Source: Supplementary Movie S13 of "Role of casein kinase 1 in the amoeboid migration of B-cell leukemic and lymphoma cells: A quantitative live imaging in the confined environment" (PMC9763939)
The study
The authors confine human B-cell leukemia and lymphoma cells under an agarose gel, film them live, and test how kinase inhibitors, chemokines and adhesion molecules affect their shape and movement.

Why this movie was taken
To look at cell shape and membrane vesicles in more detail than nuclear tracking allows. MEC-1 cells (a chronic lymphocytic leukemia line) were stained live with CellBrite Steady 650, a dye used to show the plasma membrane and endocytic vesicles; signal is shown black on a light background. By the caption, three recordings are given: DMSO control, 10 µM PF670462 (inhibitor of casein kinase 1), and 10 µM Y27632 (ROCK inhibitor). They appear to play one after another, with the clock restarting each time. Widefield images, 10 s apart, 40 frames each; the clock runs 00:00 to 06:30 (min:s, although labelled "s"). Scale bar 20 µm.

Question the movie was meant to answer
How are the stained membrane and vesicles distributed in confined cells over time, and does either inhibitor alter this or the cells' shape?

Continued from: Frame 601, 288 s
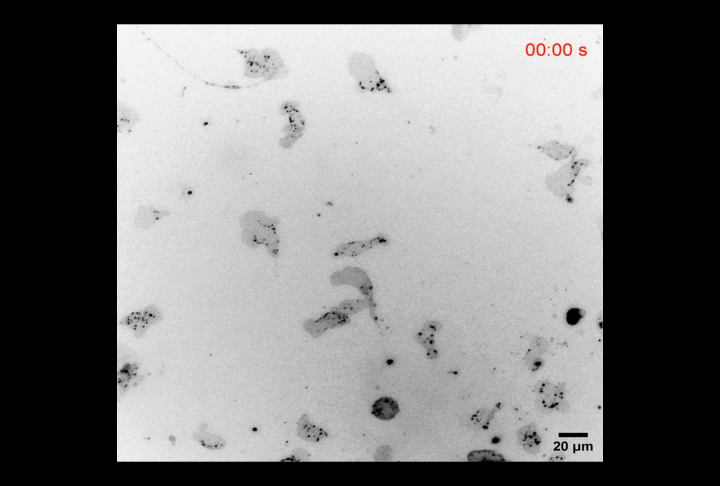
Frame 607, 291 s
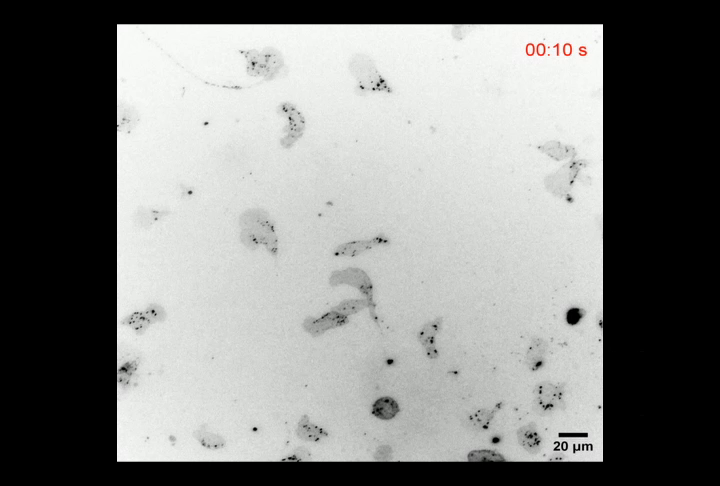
Within these 10 s the ROCK-inhibited cells already move both ends, so rears are not simply locked when ROCK is inhibited. The left-of-centre cell with a notched lobe smooths one flank of its vesicle-poor front and gains about 1 µm, while its vesicle-rich tapered pole draws up by a similar distance, leaving a fine thread behind. This supports that lobe as the leading edge. The notch in its side persists, so its two lobes have not merged.

The cell at the left edge extends its faint end about 3 µm, and its tapered end follows by about 1–1.5 µm. The small cell right of centre pushes out a narrower tip by roughly 3 µm. The curved cell's lobe advances by a micrometre at most, its beaded tail neither shortening nor lengthening, so failed rear release remains untested there. Such steps are only one or two image pixels, and one interval cannot set a speed. Vesicles shift slightly within several lower right cells without gathering at one pole. The brighter background makes staining look fainter, so that is not evidence of membrane loss.

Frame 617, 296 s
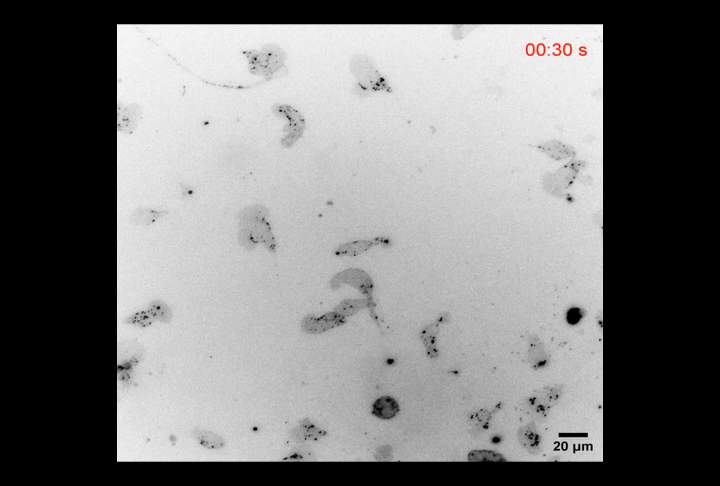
ROCK-inhibited cells keep moving their rears and can also regroup vesicles. The cell near the left edge, below the notched-front cell, travels as a unit: its vesicle-poor lobe advances about 4 µm while its tapered end follows by roughly 3 µm, with vesicles spread along the body between them. Contractility that escapes the drug, or pulling by the front, could provide that force.

The lower right cell with ringed vesicles reorganises faster. It withdraws a faint side lobe and becomes elongated, and its ring collapses as one group shifts about 5 µm toward the far pole, suggesting that a new axis is forming.

Elsewhere, fronts extend locally. The crescent-shaped upper cell grows a faint lobe of about 4 µm at its vesicle-richer end, and the small cell right of centre swells a rounded knob, bleb-like despite the inhibitor. The curved cell's beaded tail neither lengthens nor shortens, so inhibition does not affect all rears visibly alike.

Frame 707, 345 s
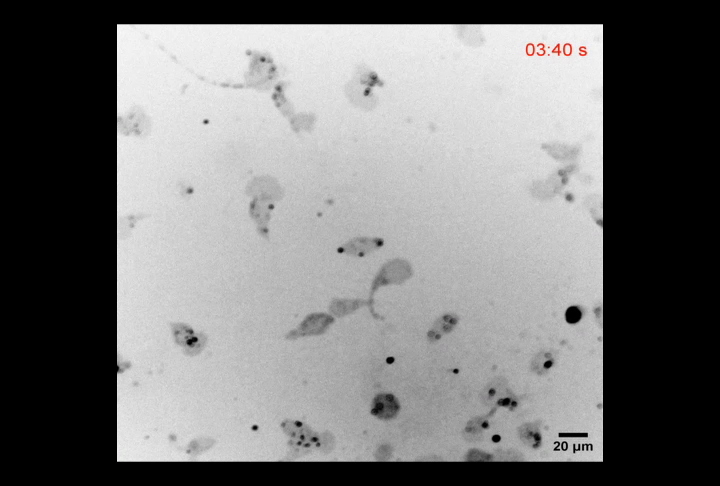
ROCK-inhibited cells can still travel with their rears, so failed rear release is clearly not general here. The cell near the left edge moves about 30 µm in just over three minutes, curving as it goes, and its tapered pole keeps pace; its larger vesicles come to lie toward the leading side, not in the taper. The lower right cell whose ring collapsed also moves roughly 30 µm. The formerly notched cell withdraws its side lobe by about 01:20, forks its front again near 02:00, resolves it into one lobe and advances nearly 20 µm, while its vesicle-rich rear follows by about 10 µm. Residual contractility, or traction from the front, probably suffices.

Other rears do lag. The curved cell swings its lobe across to the opposite side, about 30 µm, drawing out a thin neck while its tail stays near the same place without clearly lengthening. The crescent-shaped cell stretches until a pale, vesicle-free lobe hangs from its vesicle-rich body by a narrowing waist. The small cell right of centre stretches a knob out on a narrow neck, then gathers into a compact oval, so body and extension can still be drawn together.

From 02:30 vesicles seem swollen, but stained particles outside cells enlarge too: this is focus drift, not vesicle swelling or fusion.

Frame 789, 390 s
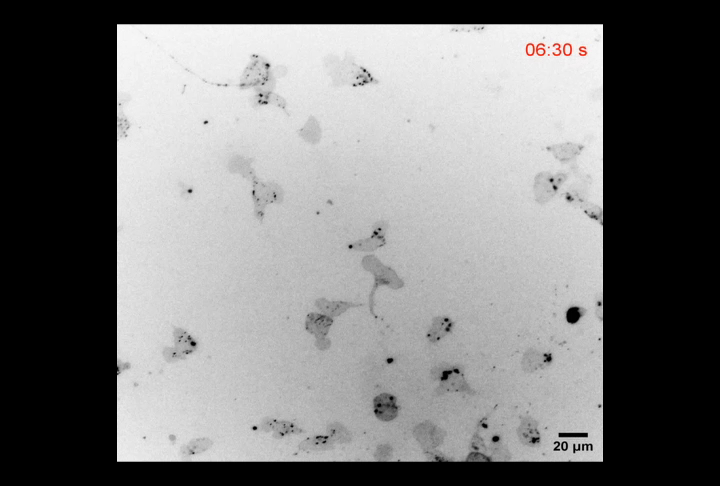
The ROCK-inhibited cells keep making fronts, but some can no longer hold themselves together. The crescent-shaped cell tears: its pale, vesicle-free lobe stays joined by a thinning thread until about 05:10, then separates, leaving a pointed remnant on the vesicle-rich body. The outline had been continuous since 00:00, and its roughly 450 µm² now divide into pieces of about 250 and 210 µm², so one cell probably shed a fragment, although without a nuclear label two small cells parting is not excluded. A front that pulls while the rear stays attached would explain it.

The curved cell leads with a single lobe until about 05:10, then grows a second beside it, becoming T-shaped by 06:30 on a long neck whose end stays anchored. A neighbour's thin link to that neck narrows and lets go by about 06:00. The formerly notched cell stretches its front onto a narrow neck while a new lobe bulges beside its vesicles; its rear still advances about 11 µm. Coexisting lobes fit weak suppression of rival fronts, although control cells also forked.

Travel still persists. The lower right cell whose ring had collapsed leaves its cluster and moves roughly 30 µm, with its vesicles massed on its advancing side and a pointed rear trailing, so vesicles need not mark the rear. The left-edge traveller, by contrast, stalls. The round speckled cell stays undivided. Vesicles look smaller and more numerous because focus recovered.

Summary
Confined MEC-1 cells crawl by turning over labile fronts around a longer-lived pole, where CellBrite-stained vesicles often gather. Faint, vesicle-poor lobes usually lead, while vesicle-rich necks trail retraction fibres. In the DMSO control (0–102 s; clock to 06:30), fronts forked, merged and swung through a near U-turn. Polarity lapsed and was rebuilt within about a minute, and one rounded cell may have entered anaphase from 04:50.

With casein kinase 1 inhibited (144–246 s), many cells redirected or forked fronts around slow vesicle poles (01:20–02:10). Some later rebuilt single fronts and drew in their rears (02:40–06:30).

With ROCK inhibited (288–390 s), one cell travelled about 30 µm in just over three minutes with its rear keeping pace. Others drew out long necks, the curved cell became T-shaped by 06:30, and one cell probably tore in two near 05:15. Presumably actin growth or pressure drives fronts and contraction pulls rears, but no marker here tests either force.

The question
The movie answers this partly. Vesicles commonly cluster at one pole and leave the spreading lobe poor in stain, but some cells scatter them, and clusters can relocate. This asymmetry appears in all three conditions (0, 170 and 390 s), so neither inhibitor abolishes it. Casein kinase 1 inhibition favours redirection over travel: nine cells moved a median of about 10 µm net in 6.5 min, against 30 µm for nine controls. The study's nuclear-label movies of MEC-1 cells agree (medians about 24 µm in DMSO, 5 µm in PF670462, 11 µm in Y27632). ROCK inhibition may favour thin necks and coexisting lobes (345–390 s), although several rears keep pace, as in T cells whose long tails mostly retract in the end [PMC2808253]. Each condition is one small field here. The shorter scale bar under Y27632 shows lower magnification, and focus drifted, so vesicle sizes should not be compared by eye.

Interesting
The vesicle pole often outlasts successive fronts, as in the control U-turn (71 s) and the inhibited cell's sweep (235 s). It could carry polarity memory, or merely collect vesicles passively. I am confident of the pattern, not its cause: two ROCK-inhibited cells travelled with vesicles on the leading side. Imaging vesicles with myosin and centrosome markers, then displacing them, would test this.

One rounded control cell's peripheral vesicle ring gave way to a band as the cell lengthened by less than 2 µm (102 s). Anaphase is possible, but no furrow had formed. A DNA label and longer filming would show whether it divides and whether daughters share vesicles equally.

Under ROCK inhibition, a vesicle-free lobe of about 210 µm² broke from a vesicle-rich body of similar size, their areas summing to that of the earlier single outline. This supports a cell tearing when its front pulls and its rear stays attached, with moderate confidence; the beaded 100 µm thread nearby may be an older tether. Nuclear and actin labels, with drug washout, would show whether the fragment is anucleate and still crawls.

